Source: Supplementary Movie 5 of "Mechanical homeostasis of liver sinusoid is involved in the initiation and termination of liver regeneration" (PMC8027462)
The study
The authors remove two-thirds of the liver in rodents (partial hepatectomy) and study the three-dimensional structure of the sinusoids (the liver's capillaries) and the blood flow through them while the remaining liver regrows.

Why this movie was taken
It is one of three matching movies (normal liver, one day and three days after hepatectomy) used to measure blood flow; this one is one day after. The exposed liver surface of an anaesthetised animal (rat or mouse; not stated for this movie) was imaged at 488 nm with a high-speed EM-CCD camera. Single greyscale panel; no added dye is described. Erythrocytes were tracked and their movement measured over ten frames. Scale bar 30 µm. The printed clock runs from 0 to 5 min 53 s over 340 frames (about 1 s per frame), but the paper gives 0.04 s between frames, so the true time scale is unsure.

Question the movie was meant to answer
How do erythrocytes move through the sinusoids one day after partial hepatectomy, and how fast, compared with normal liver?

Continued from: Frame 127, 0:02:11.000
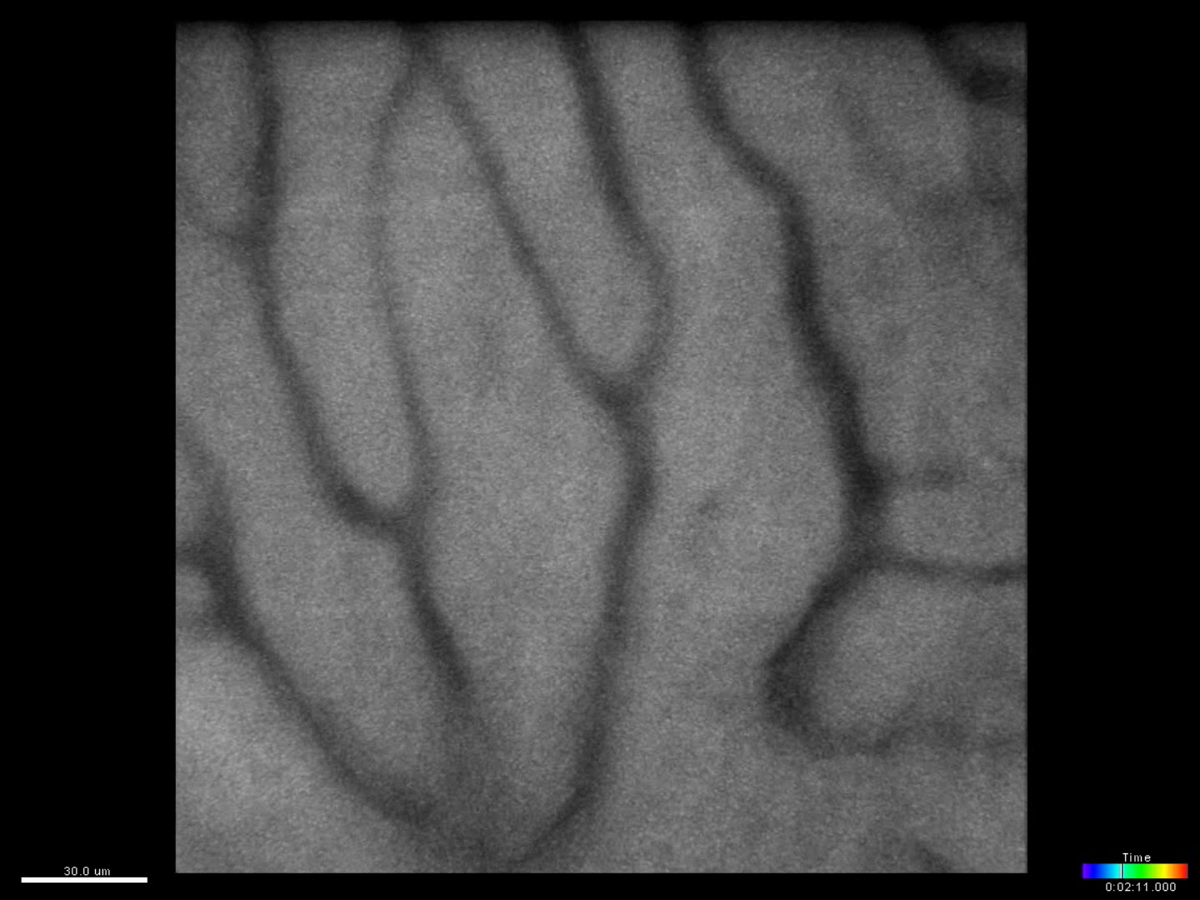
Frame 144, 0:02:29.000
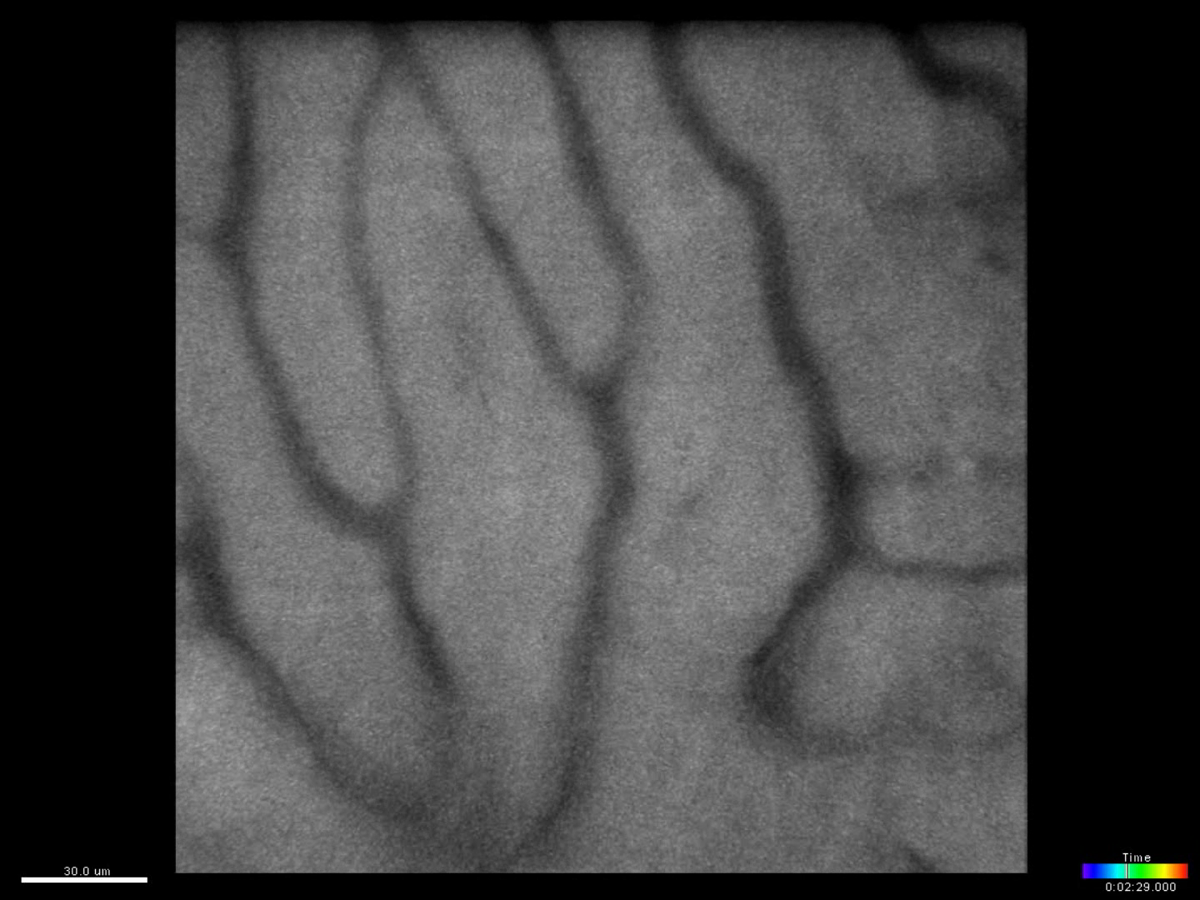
Blood continues through the same open sinusoids in unchanged directions, with steps of about 13–17 µm per frame. Partway through, a pale, probably plasma-rich stretch travels along the trunk to the central Y-junction in about three frames, and the right limb then thins around its bend without breaking. This order shows the trunk supplying the limb. In the thick right-hand sinusoid, groups run away from the branch point, so the late paling of the mid-vessel stretch marks a thinner column arriving from there.

The thin branch's dark stretch reappears and holds its place relative to the junction while groups pass through it, so vessel depth or shape probably explains it.

The tissue swings about 4 µm further to its far position, then returns almost 9 µm to rest. This crest comes about 66 frames after the last one, with a long still pause between, the pattern of slow breathing. That is about one breath every 2.7 s at the paper's interval, but more than a minute per breath by the clock, which strongly favours the shorter interval. Group speed does not obviously change during the swing.

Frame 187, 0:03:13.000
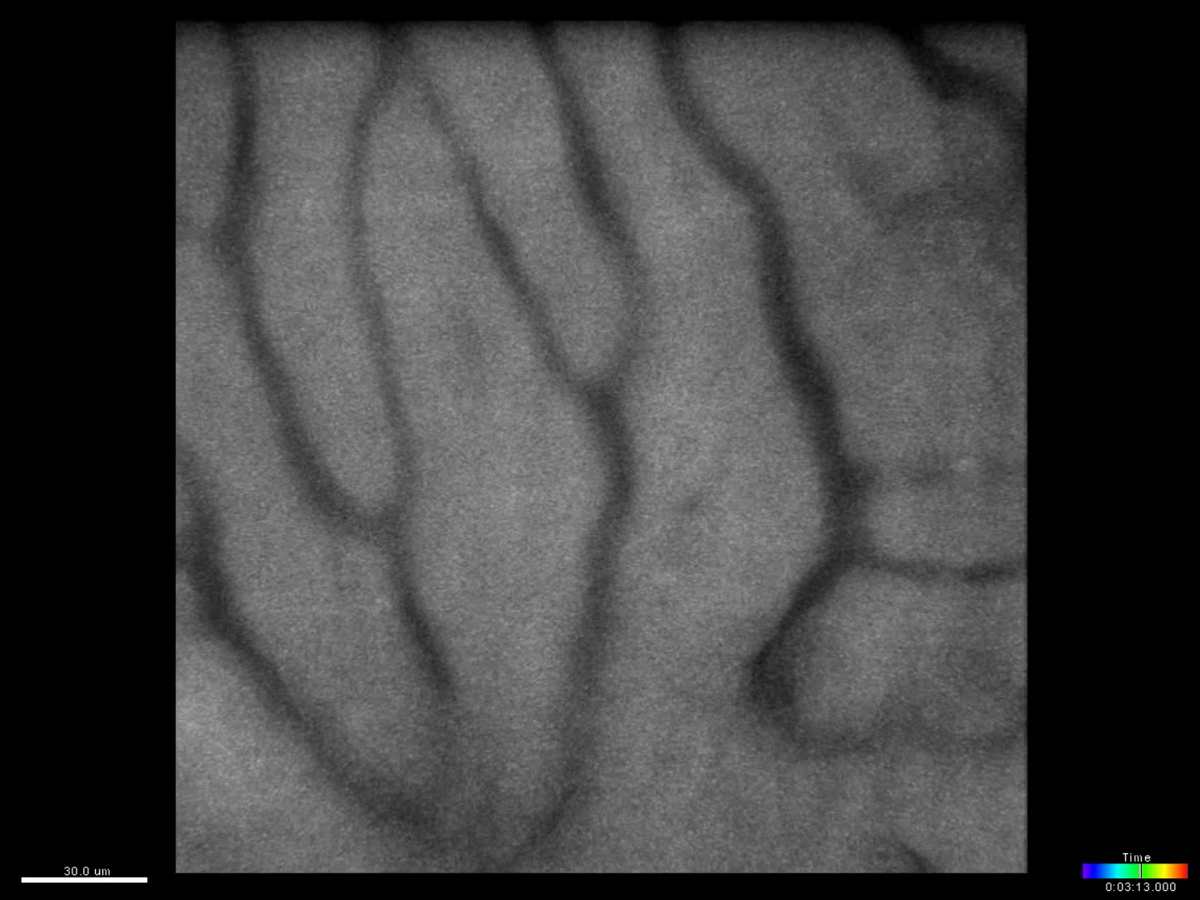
Two plasma-rich gaps give one of the clearest views of flow. Both leave the branch point of the thick right-hand sinusoid within a few frames of each other and travel its whole visible length. The second crosses about 120 µm in eight frames, about 15 µm per frame or 375 µm/s at the paper's interval. The blood column closes behind each, so the vessel stays open. Later a long, dense erythrocyte group runs the length of the slender sinusoid, away from its lower junction.

Shorter groups and gaps leave the central Y-junction through the right limb and thin branch, about 13–14 µm per frame. The repeated filling and paling at the right limb's bend is therefore traffic from the junction. The denser stretch above the bend keeps its place throughout, so a wider or deeper lumen probably adds to it. The thin branch's dark stretch likewise evens out and returns where it was.

The tissue rests within about 1.5 µm during this pause between swings, so neither motion nor a large focus change can explain the travelling patterns. No sinusoid loses its filling.

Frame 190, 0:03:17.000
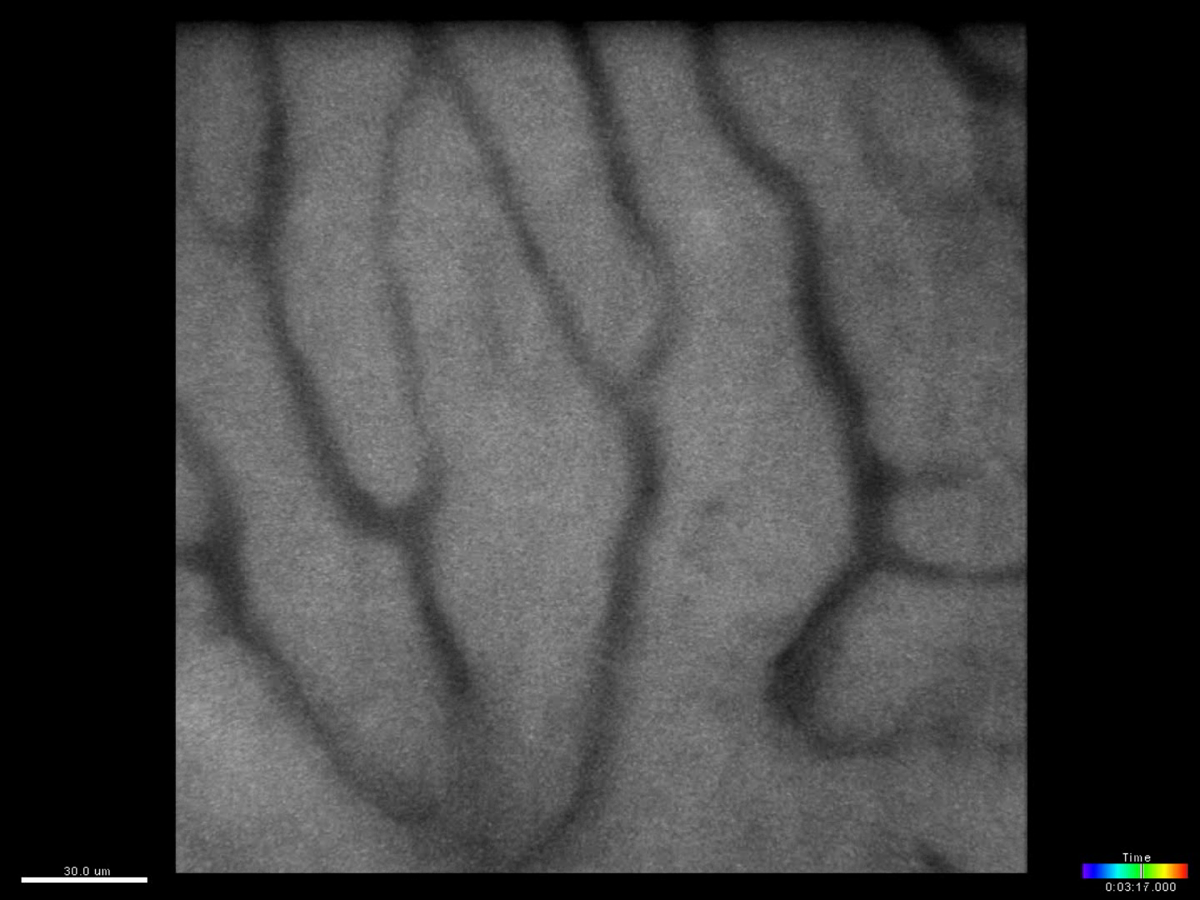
A single plasma gap travels along the trunk into the central Y-junction, the clearest such passage so far. It lies far down the trunk at first, then about 40 µm from the junction, then about 17 µm, and in the last frame it fills the junction itself. Erythrocytes close the trunk behind it, while the dense group just ahead of it sits at the junction and then moves on. The junction therefore pales because the gap has arrived, and the trunk darkens because new cells follow from upstream. The sinusoid stays open.

The gap advances about 20 µm per frame, about 500 µm/s at the paper's interval or 20 µm/s by the clock. The first step is about twice as long, but the clock skips a second there. As before, the trunk is faster than the branches it feeds, as expected when one vessel supplies two.

The tissue begins another swing, about 6 µm across the trunk, so it cannot imitate movement along it. The slender sinusoid further left pales without visibly closing, as sparser cells enter it from its lower junction.

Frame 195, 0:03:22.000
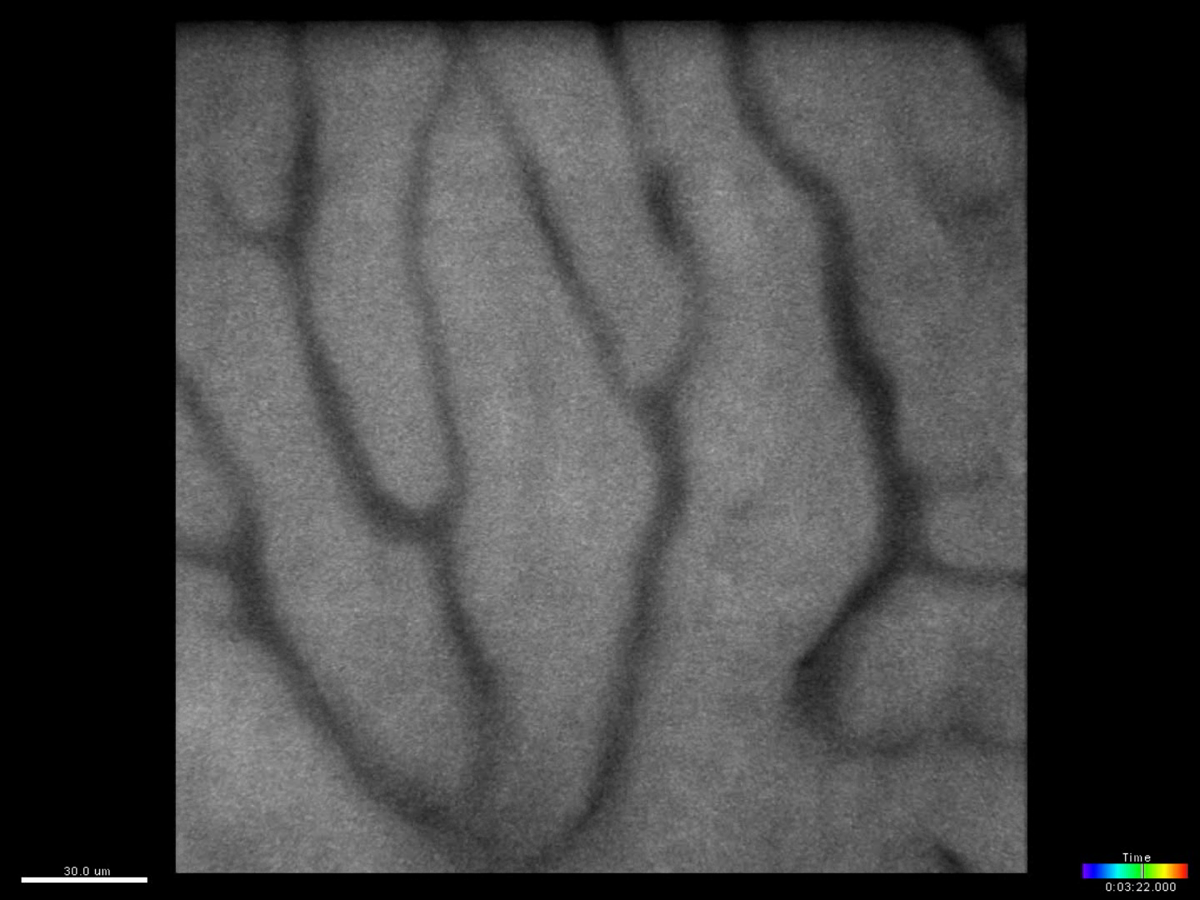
The plasma gap leaves the central Y-junction and enters its daughters, followed by dense erythrocyte groups. In the right limb the gap moves past the junction, around the bend and into the limb above. Behind it, the junction darkens, then the lower limb, then the bend, and a compact dark group finally stands above the bend. Gap and group keep their order and spacing over several frames, so this is true movement away from the junction. It averages about 11 µm per frame, about 275 µm/s at the paper's interval.

A weaker gap and a dense group travel the same way along the thin branch, about 16 µm per frame. The gap therefore divides between the branches, and the compact patch in the thin branch is travelling cells crossing its usual dark stretch.

The group above the bend is darker than the ordinary column, so its cells are probably tightly packed. The slender sinusoid refills, confirming that it stayed open. The tissue moves about 6 µm further across the vessels, and little in the last step, so it cannot account for this sequence.

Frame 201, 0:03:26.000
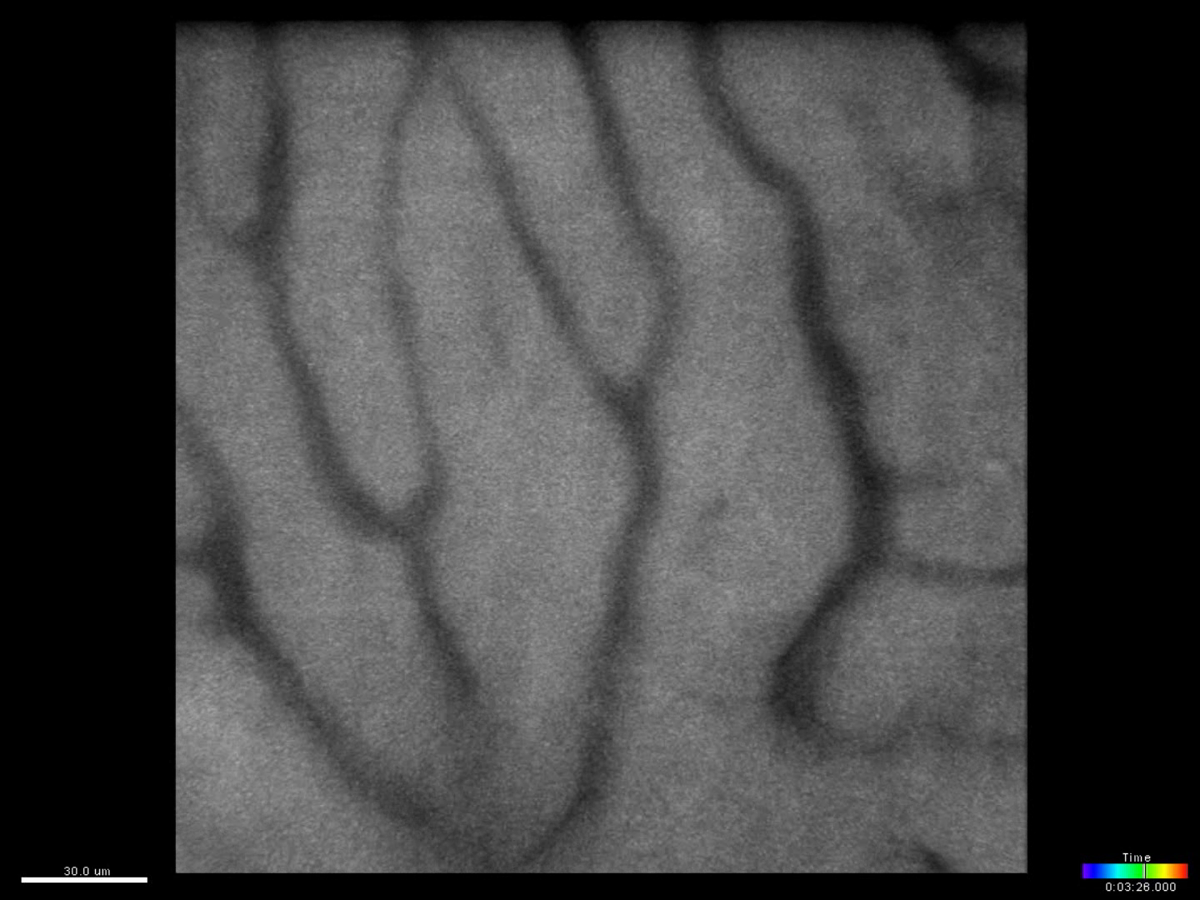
The dense erythrocyte group in the right limb travels on away from the central Y-junction and passes out of view, with the plasma gap ahead of it. Both edges of the group advance about 11 µm per frame over successive frames, about 275 µm/s at the paper's interval and slightly slower than this limb's usual 12–13 µm. The blood behind fills the limb evenly, and no bulge remains where the group sat, so the group itself was a moving pack of cells. The trunk feeds this limb, and the thin branch also carries blood away from the junction, about 16 µm per frame.

Late in the interval a paler stretch appears at the limb's bend and starts outward along it. The thin branch's pale end at the junction fills as cells enter from the trunk, while the thick right-hand sinusoid stays filled.

The tissue reaches the far end of its swing and then returns about 6–7 µm, mostly after the group had moved. Flow along the vessels continues through the turn of the swing.

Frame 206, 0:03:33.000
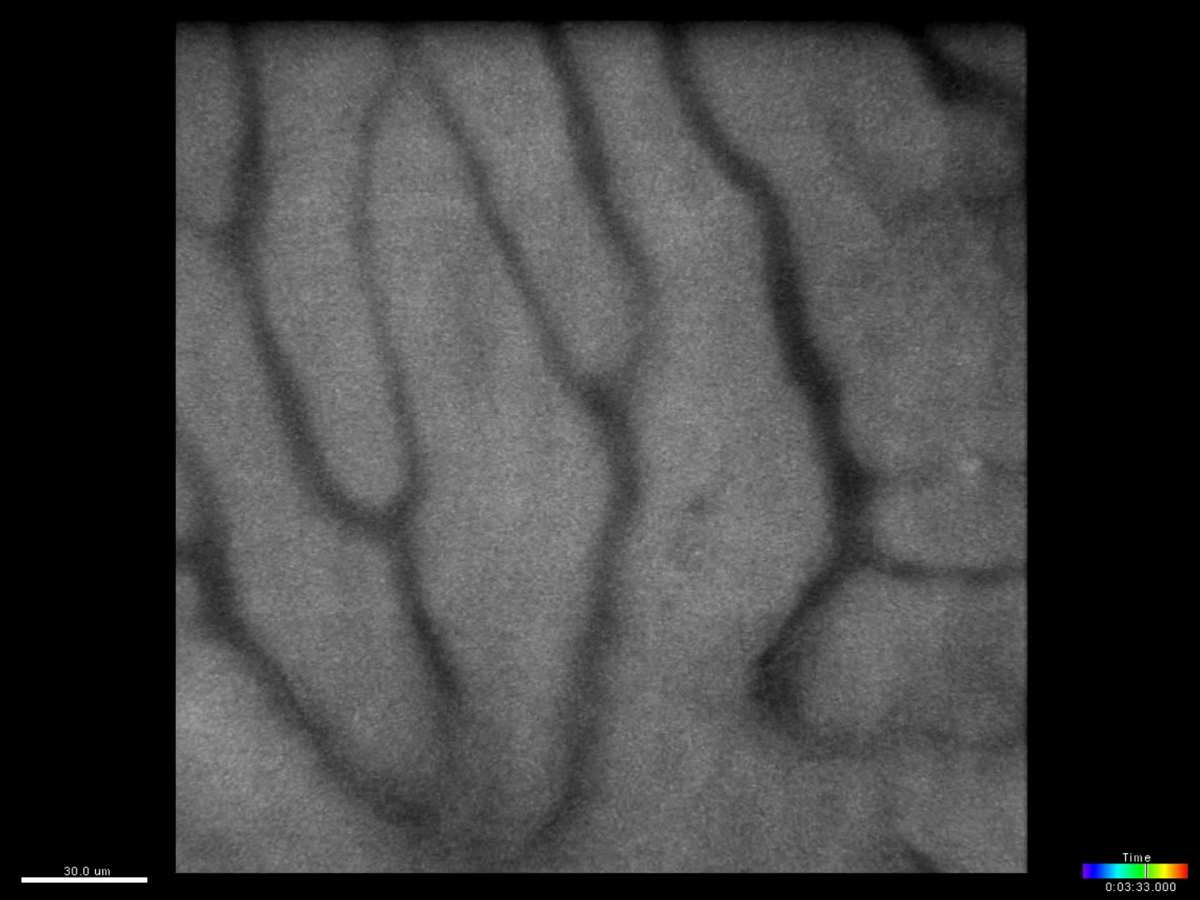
Blood keeps advancing through the same open sinusoids in the same directions. In the right limb, the paler stretch that formed at the bend moves outward, leaving the view within about two frames, and the blood following it has mixed density, so the limb pales and refills between bend and junction. Steps remain about 12–13 µm per frame.

A denser stretch above the bend holds nearly the same place relative to the tissue for several frames while these patterns run through it. It is therefore not a stalled group; a wider or deeper lumen there probably makes the column look darker.

The side branch off the thick right-hand sinusoid ends darker and more continuous, probably because more erythrocytes entered it, while the thick sinusoid itself stays densely filled.

The tissue settles back by about 5 µm as the swing ends. Faint hepatocyte patches change in clarity and the trunk's lower end blurs, so a focus change could explain part of the limb's paling, but not a pattern that moves along the vessel.

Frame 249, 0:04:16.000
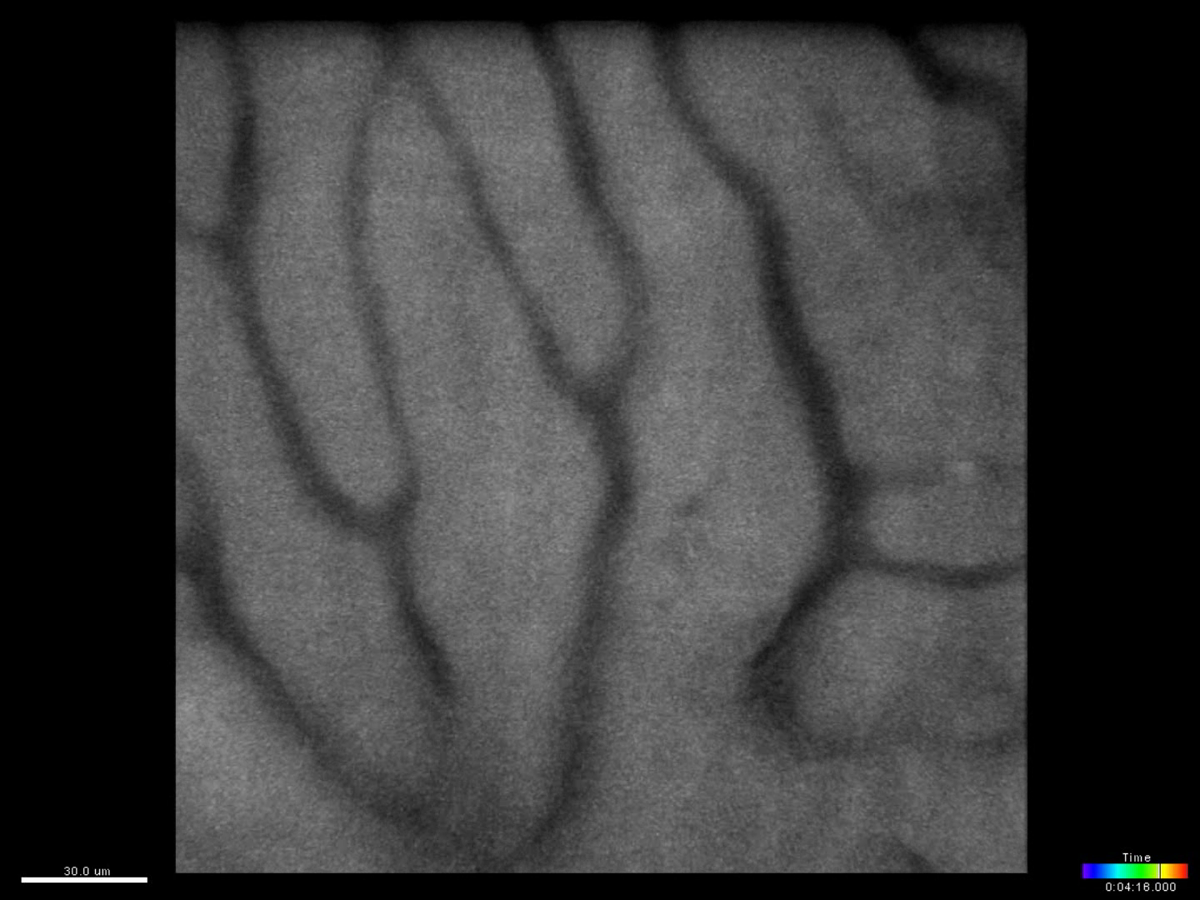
Erythrocytes stream through every sinusoid in view at the same pace as before, about 12–13 µm per frame in the right limb and thin branch, 13 in the thick right-hand sinusoid, 16 in the slender one and 20 in the trunk. Several passages stand out. In the right limb a plasma gap, then a dense group, travels away from the central Y-junction. Toward the end a plasma gap runs up the thick sinusoid from its branch point. At about the same time a dense group, preceded by a gap, crosses the slender sinusoid from its lower junction in about six frames.

Other contrasts stay put. In the thin branch the usual dark stretch becomes compact, evens out and returns in place, and the right limb stays weakest around its bend and denser above it. Moving cells vary the darkness of both, but vessel shape or depth probably sets where it lies, because the same blood passes pale and dark stretches alike.

The tissue rests within about 1.5 µm, so these travelling patterns are blood and not motion. No vessel closes.

